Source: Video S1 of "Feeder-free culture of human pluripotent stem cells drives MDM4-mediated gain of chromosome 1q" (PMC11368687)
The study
The authors ask how culture conditions affect which chromosome changes build up in human pluripotent stem cells. They compare normal lines with matched sublines carrying an extra copy of part of the long arm of chromosome 1, called v1q.

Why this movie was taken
To follow single cells of both sublines over time. Left panel, labelled "Wild-type": H7 human embryonic stem cells. Right panel, labelled "v1q": H7 v1q cells, karyotype dup(1)(q21q42). Both are grown without feeder cells, in E8 medium on vitronectin. The images are greyscale, with no fluorescent marker mentioned. In the related lineage tracking, Y-27632, needed for single-cell passaging, was present for the first 24 h after plating. Images were taken every 10 min over 96 h. The file opens with a title card, and a panel may be blank at times; in the last frame only the right panel shows an image. No clock or scale bar is visible in the frames supplied.

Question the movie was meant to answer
How do individual cells of each subline divide, and what becomes of them and their daughters, over several days in this culture?

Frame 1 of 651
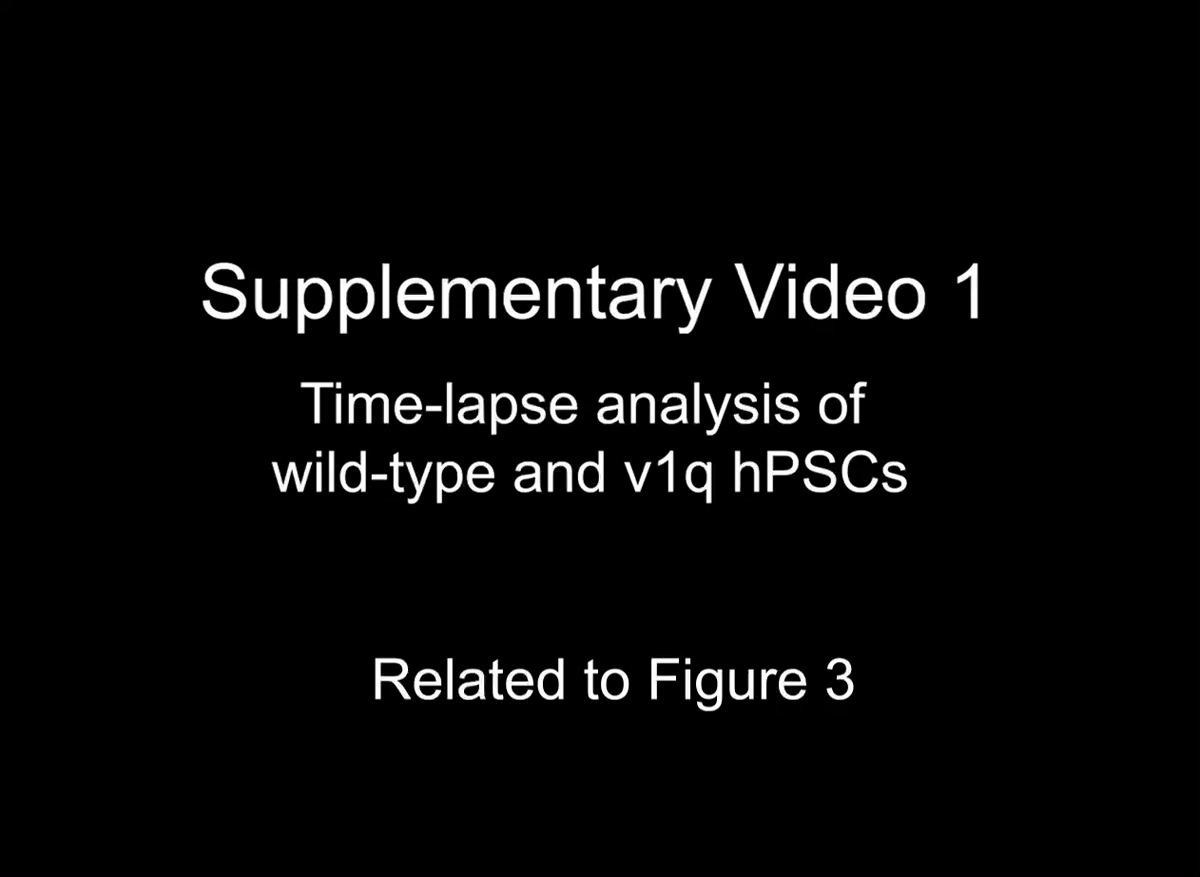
Human pluripotent stem cells normally live as tight epithelial colonies, joined by E-cadherin and anchored here to vitronectin, probably mainly through integrin αvβ5. In E8, insulin supports survival and growth, while FGF2 and TGFβ signalling sustain pluripotency. From other work, these cells cycle fast with a short G1, suffer considerable replication stress and sit close to the threshold for apoptosis, so a faulty division or DNA damage readily kills them. Separating them into single cells also drives ROCK-dependent actomyosin contraction, blebbing and death, and Y-27632 blocks this during the first day.

The v1q subline carries an extra copy of 1q21–q42. That interval includes MDM4, which restrains p53, and MCL1, which opposes mitochondrial apoptosis, so extra dosage could plausibly help cells survive. Faster cycling or better attachment could equally give an advantage, and a colony's final size alone cannot separate these. Following each founder and its daughters can, because it records division timing and death separately.

The movie has not yet shown the living system: this frame is only the title card, naming wild-type and v1q hPSCs. Attachment, cell number, health and any difference between the sublines therefore remain unknown until the cells appear.

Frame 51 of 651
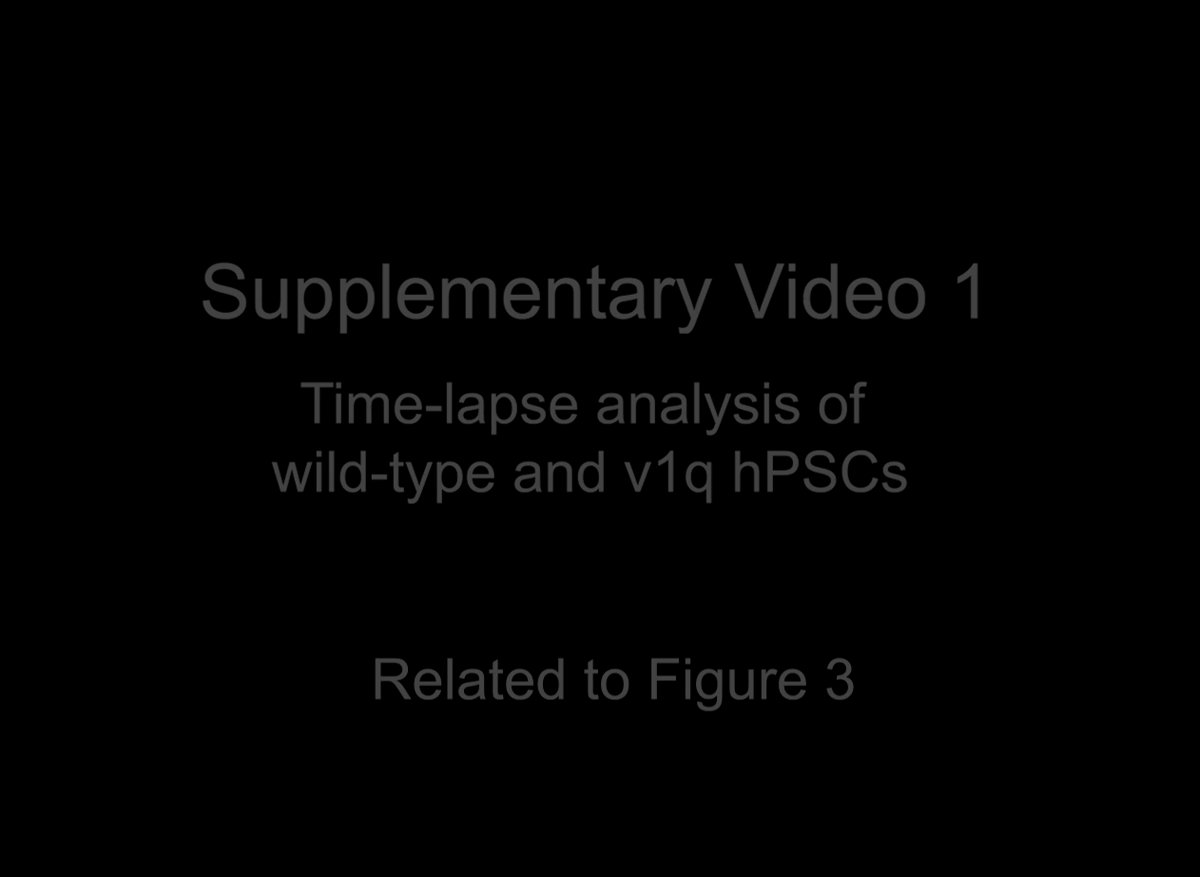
Neither the wild-type nor the v1q cells have appeared yet: the title card only fades over this interval, so nothing can be said about their attachment, division or death. These 50 frames also cannot be counted as culture time. Images every 10 min over 96 h give roughly 577 time points, fewer than the 651 frames in the file, so the surplus is probably taken up by the title and any blank stretches, and hours of imaging should be counted from the first frame that shows cells. How long the cells had been plated by then is not stated.

That starting point matters for reading the biology, because Y-27632 was present for the first 24 h after plating in the related tracking. If the same schedule applies here, early survival would reflect cells with ROCK-driven contraction suppressed, while deaths after at most about the first 144 cell images would occur without that protection and would test each subline's own tolerance of stress and faulty division more directly.

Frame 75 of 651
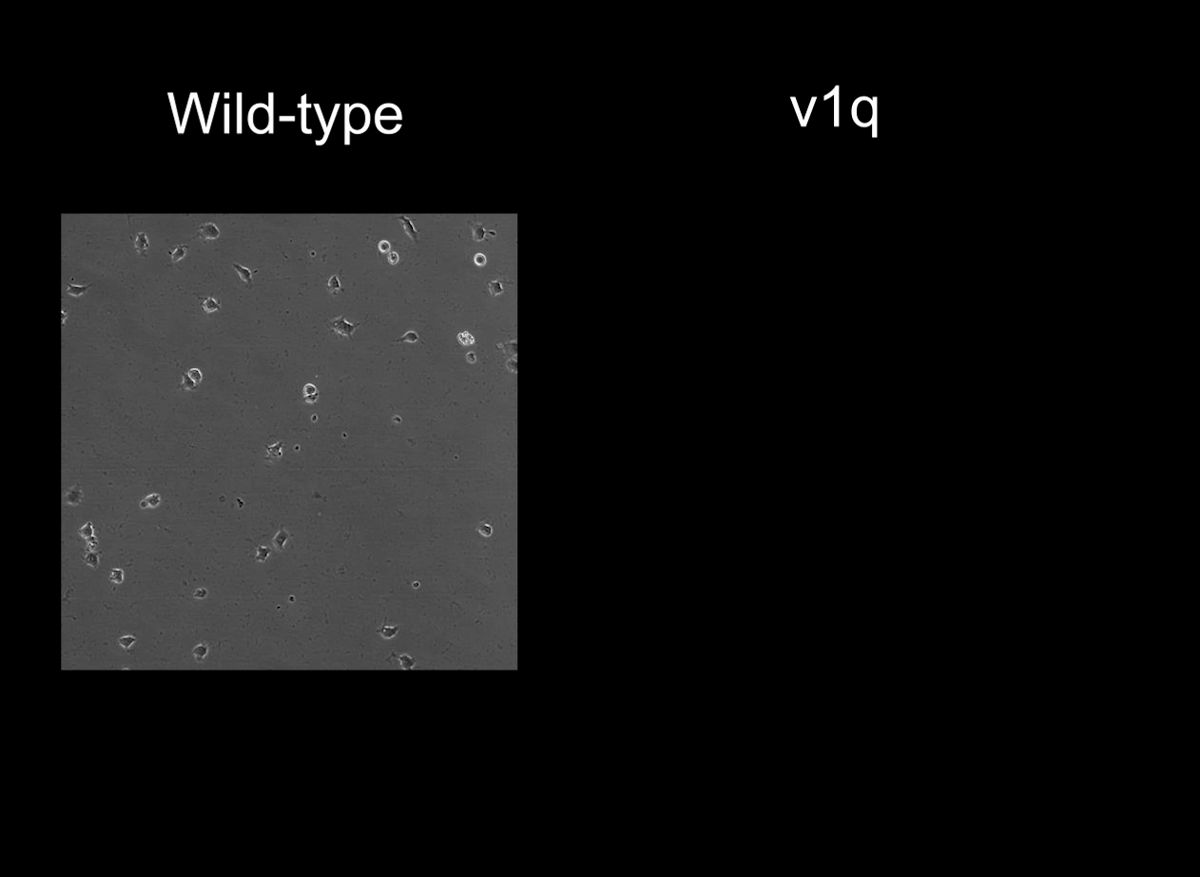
The wild-type cells have attached to the vitronectin, mostly as isolated cells, and many are already flattening. Roughly thirty lie scattered, several sending out short pointed protrusions where new integrin adhesions are probably gripping the substrate. That degree of spreading suggests some time passed between plating and this image. With little cadherin contact, they probably still depend on Y-27632, if it is present as in the related tracking; their thin, spiky shapes would fit low ROCK contractility.

A few cells remain round and phase-bright, some in touching pairs. They could be loosely attached, in mitosis or just divided, or dying, and pairs may simply be incompletely separated cells; only their next images can tell. Small dark bodies are probably remnants of cells lost at dissociation.

The v1q panel is still blank, which says nothing about those cells. Because the panels start apart, the sublines should be compared by each panel's own elapsed time.

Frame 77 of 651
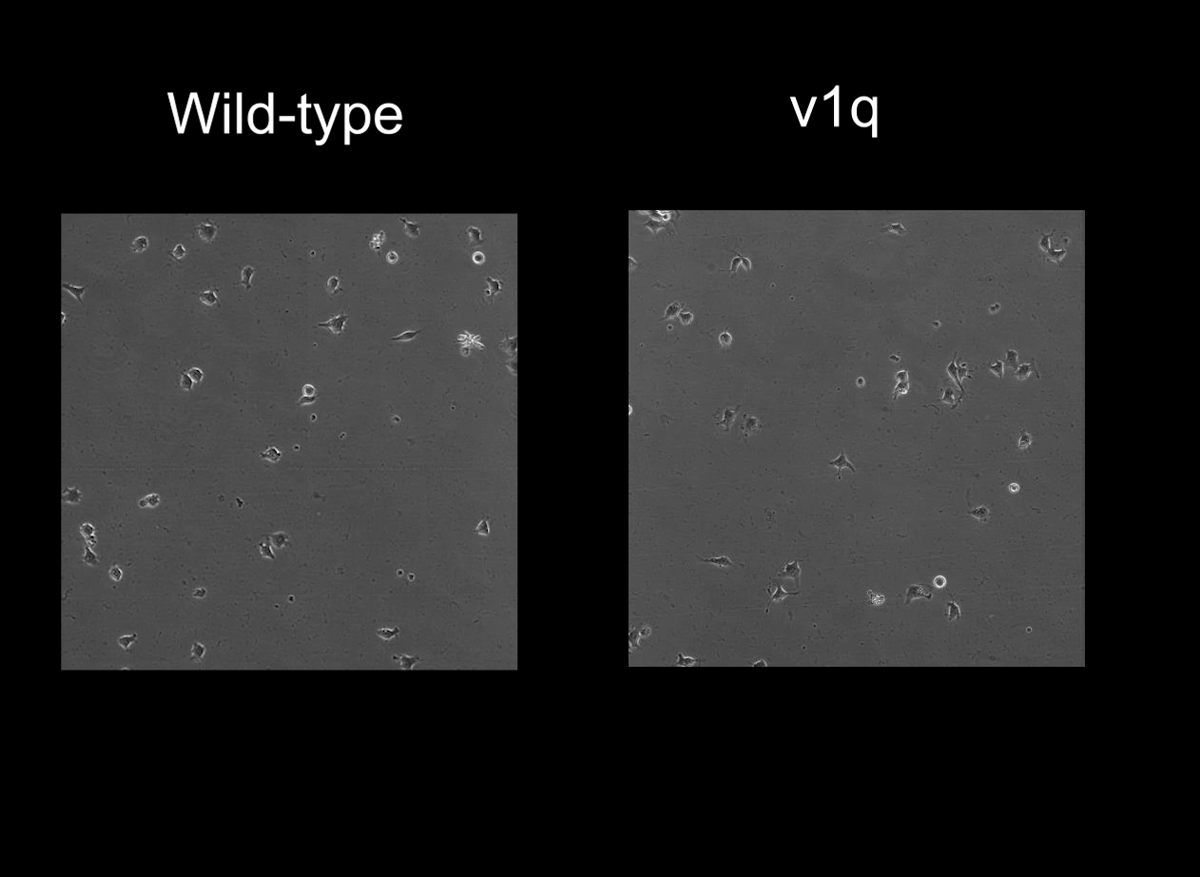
The wild-type cells keep remodelling their grip on vitronectin, and at least one now looks to be dying. Over about 20 min at the stated interval, the bright, lumpy cell at the far right of that population burst into a star of blebs. Membrane is probably tearing away from the actin cortex, as in apoptosis, although Y-27632, if present, should blunt ROCK-driven blebbing. One member of the upper round pair also became knobbly while its partner stayed smooth, so neighbours can diverge within minutes. Elsewhere a rounded cell flattened into a triangle and a teardrop-shaped one stretched into a spindle, showing active spreading.

The v1q cells appear for the first time, already attached, spiky and about as sparse as wild-type, so neither subline has an obvious head start. Their pairs, including one mirror-image pair, may be new sisters, but no division has been seen. One granular v1q cell may also be dying, and counts this small show no survival difference.

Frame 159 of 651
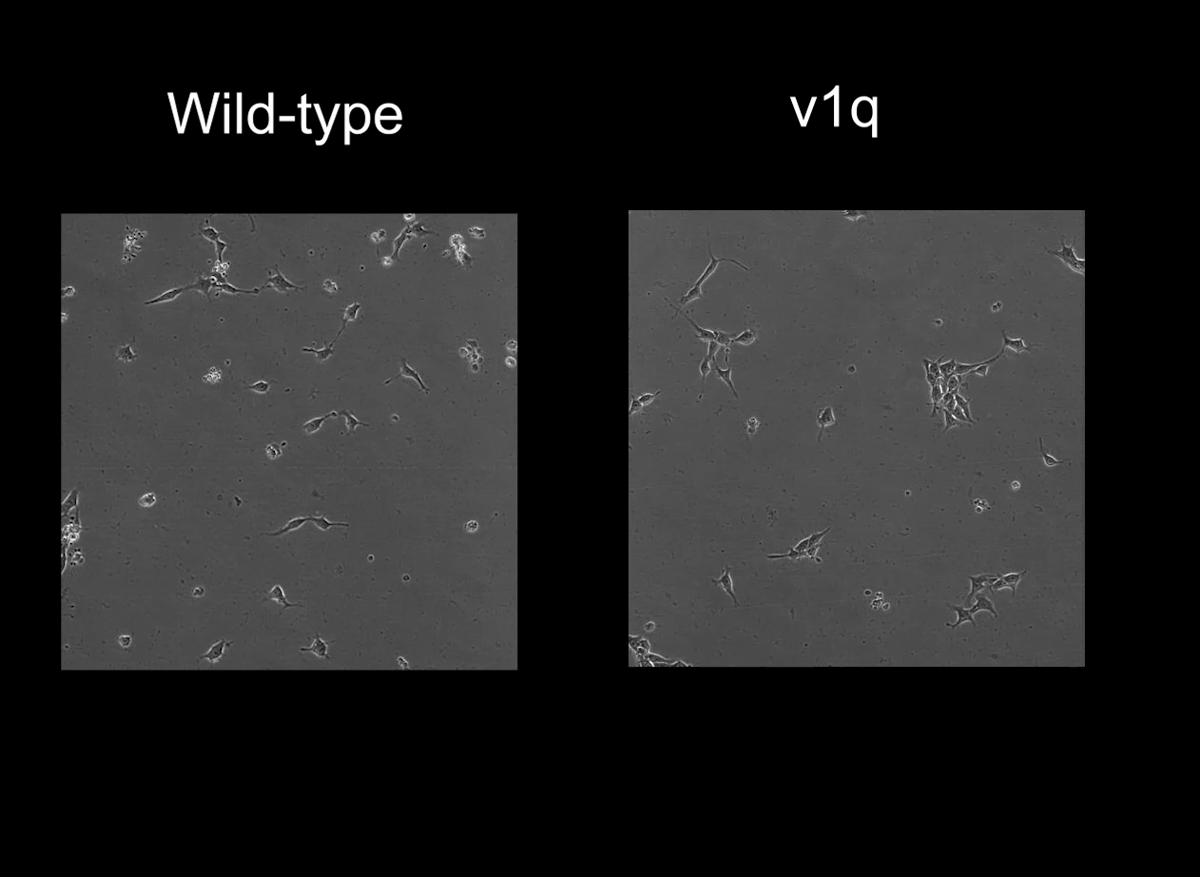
Both sublines have turned from spiky newcomers into motile, elongated cells. They migrate and re-form contacts, probably through E-cadherin, with long tails consistent with weak ROCK-driven retraction if Y-27632 is still present. At the stated interval this covers nearly 14 h.

Wild-type cells can divide alone. Within the first two hours two isolated cells round into bright spheres, split into touching pairs and respread as linked sisters; later a teardrop-shaped cell low in the field gives a mirror-image pair. Wild-type losses are nevertheless clear: the star-shaped blebbing cell never recovered, and the cell that had flattened into a triangle soon became a granular body, so early spreading did not guarantee survival. More granular bodies appear later, including one within a chain of cells.

The v1q cells also die, leaving fragments, but gather into larger groups, and several round up brightly and are replaced by spread cells, suggesting mitosis. By eye they number about 35 against about two dozen living wild-type cells, from similar starts. Fewer deaths, more divisions or migration into the field could each explain that lead.

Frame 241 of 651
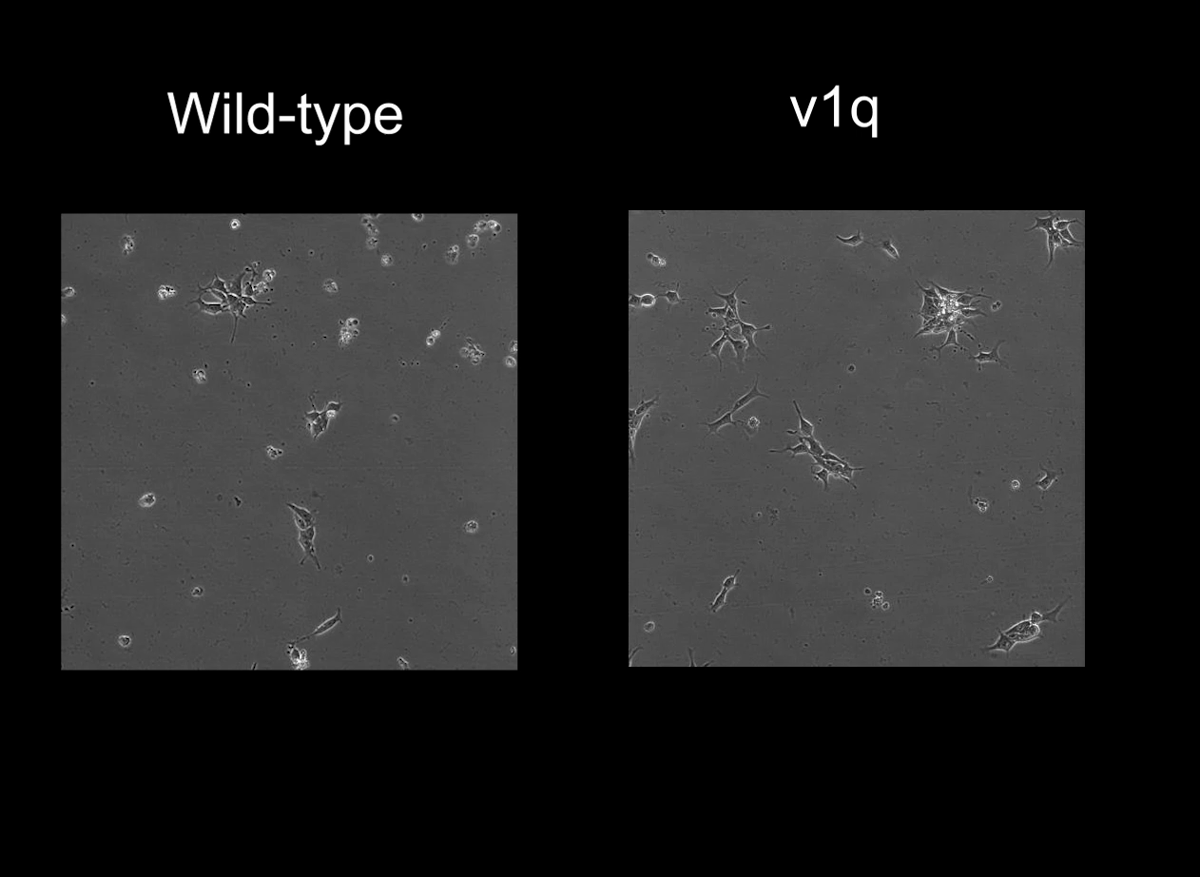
The two sublines are now visibly diverging, and the fate of newborn cells is one place they differ. At least three lone v1q cells round into spheres, split into touching pairs and respread as linked sisters within about an hour, and a flattened cell near the upper edge also becomes a linked pair. None of these sisters dies here. One pair crawls into a neighbouring group, so a larger group is not simply clonal growth.

Wild-type cells divide too. On the upper right side a lone cell stays spherical for about an hour, splits cleanly, and its sisters stretch into healthy spindles; then both collapse into granular blebs within about 2.3 h of the split, probably by apoptosis. Two divisions within small central groups fare better, with all daughters still alive hours later. Other spread cells also become granular bodies, leaving about 20 living wild-type cells, by eye, against about 50 v1q. v1q is not spared: one lumpy cell becomes a persistent granular remnant.

About 25 h into imaging, stretched chains in both sublines draw into compact clusters. Y-27632 removal, restoring ROCK contractility, would fit, but ordinary cadherin adhesion could do the same; and wild-type deaths began earlier, so withdrawal cannot explain them all.

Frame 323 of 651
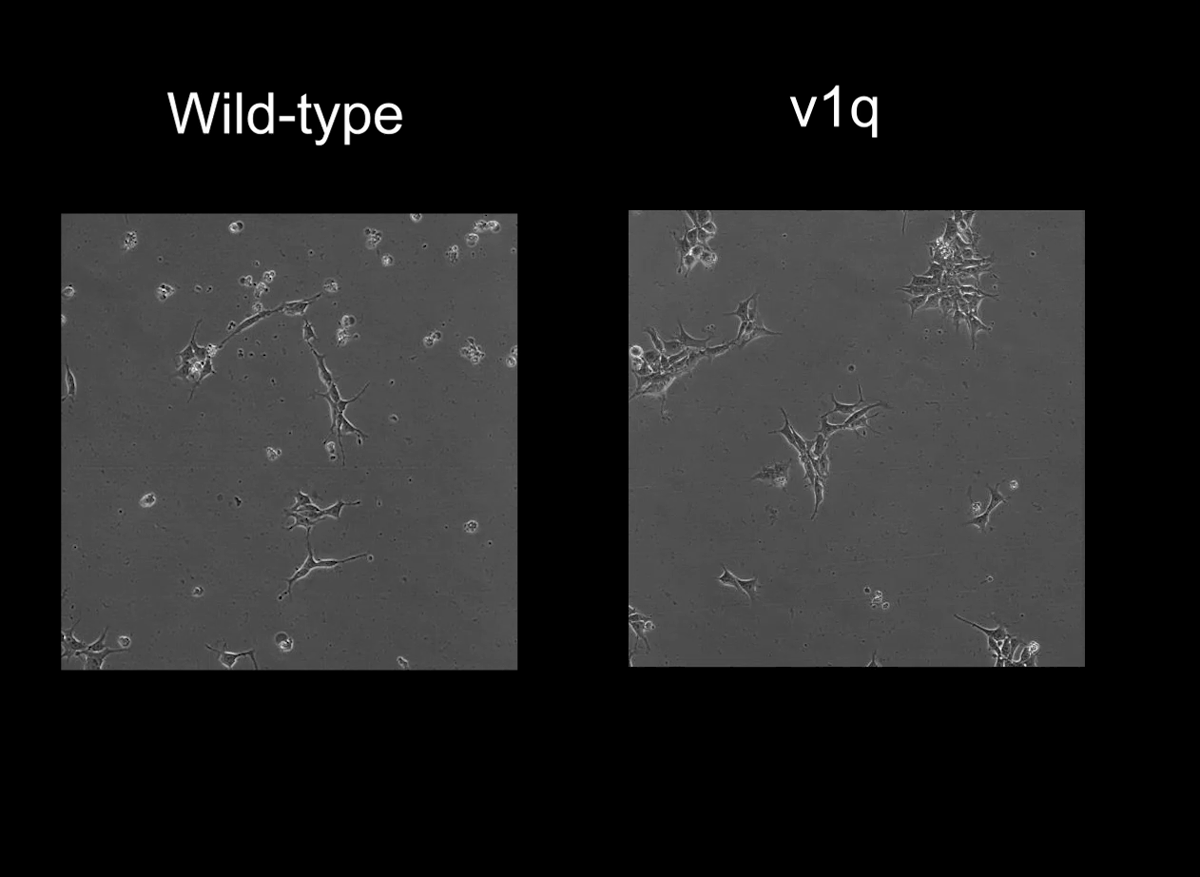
Surviving cells of both sublines keep crawling, dividing and rejoining, and v1q still has the larger living population. Over nearly 14 h, the largest v1q colony expands, partly by contacting cells arriving beside it. The upper-left group splits, and some of its members join the edge group. Colony size therefore mixes division with migration; a pair near the upper edge probably crawls out of view rather than dying. At the right a lone v1q cell becomes a sphere and then two linked sisters within about an hour.

A granular look is not always death. One v1q sister pair crawls onto an old granular body and drags it along, so the pair looks small and granular while both cells keep moving. The lone lower pair remains two cells throughout.

Wild-type survivors stretch from compact groups into chains, leaving granular remnants behind. The lowest cell of the central chain rounds, becomes a doublet and respreads as two cells that stay alive. A round body near the bottom persists for hours, too long for ordinary mitosis, and most older bodies never respread. Few new deaths are obvious, and the area of moving wild-type cells, lowest at about 31 h, begins to recover.

This renewed stretching weakens my earlier link between compaction and Y-27632 removal; reversible cadherin contacts and traction fit better.

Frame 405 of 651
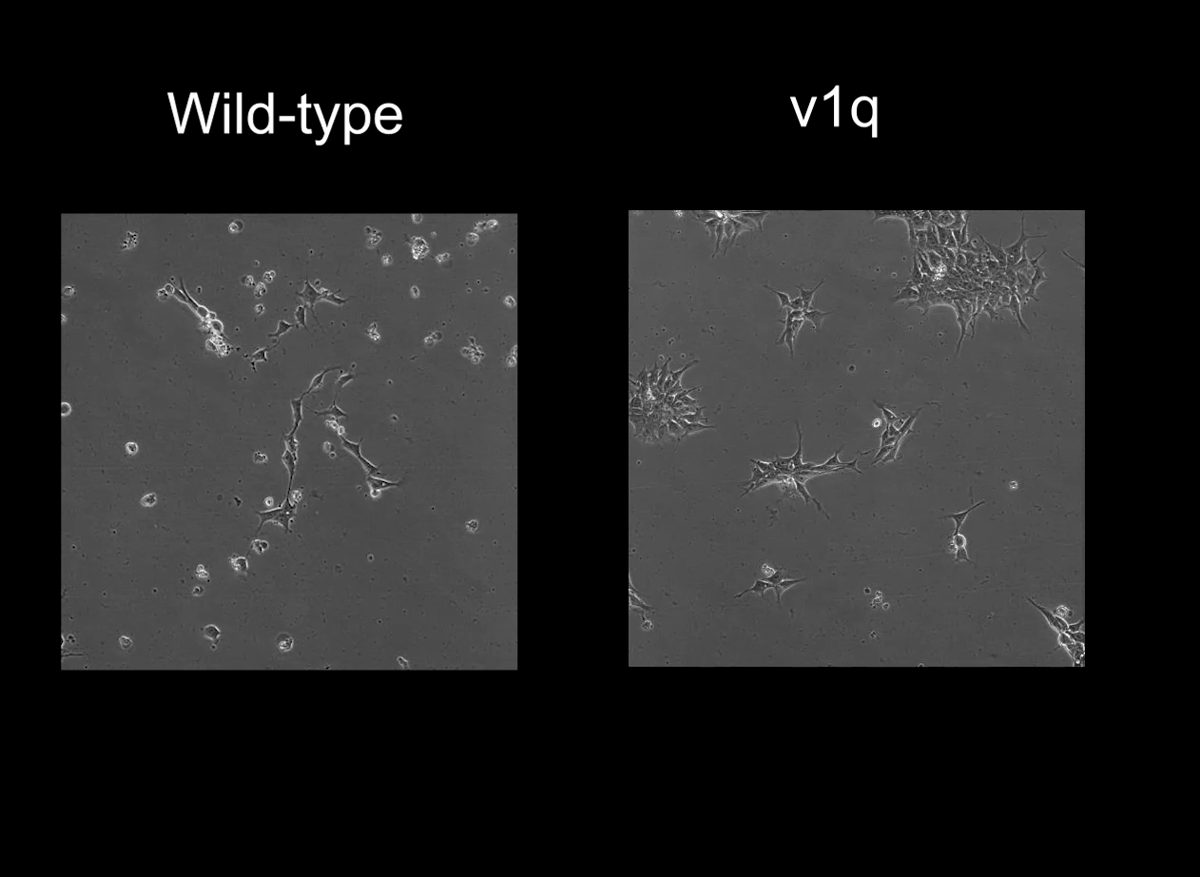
The v1q colonies are now growing strongly, while wild-type losses again offset much of their division. Low in the wild-type field a lone cell completes division: a bright doublet respreads as two linked, elongated sisters, which crawl for about two hours before first one and then the other collapses into granular blebs, both within about 3.7 h of the split. A neighbour that balled up beside them carries one remnant away and stretches out again, so only part of that trail of bodies is new death. Above, part of a chain contracts around a smooth sphere, possibly in mitosis, into a bright granular mass; within about two hours living cells stretch out of it again, leaving a persistent granular core.

The largest v1q colony widens, and the one at the left edge becomes a dense rosette. A small group that broke away from it grows into a star-shaped cluster, so migration seeds new colonies that probably expand by division. Both sisters of the lone lower pair divide again, about 22 and 24 h after their own birth, giving four cells; granular material then appears among them.

Replication stress or faulty mitosis could trigger p53-dependent apoptosis in wild-type; extra MDM4 or MCL1 might blunt it, but better cell contact could also protect v1q.

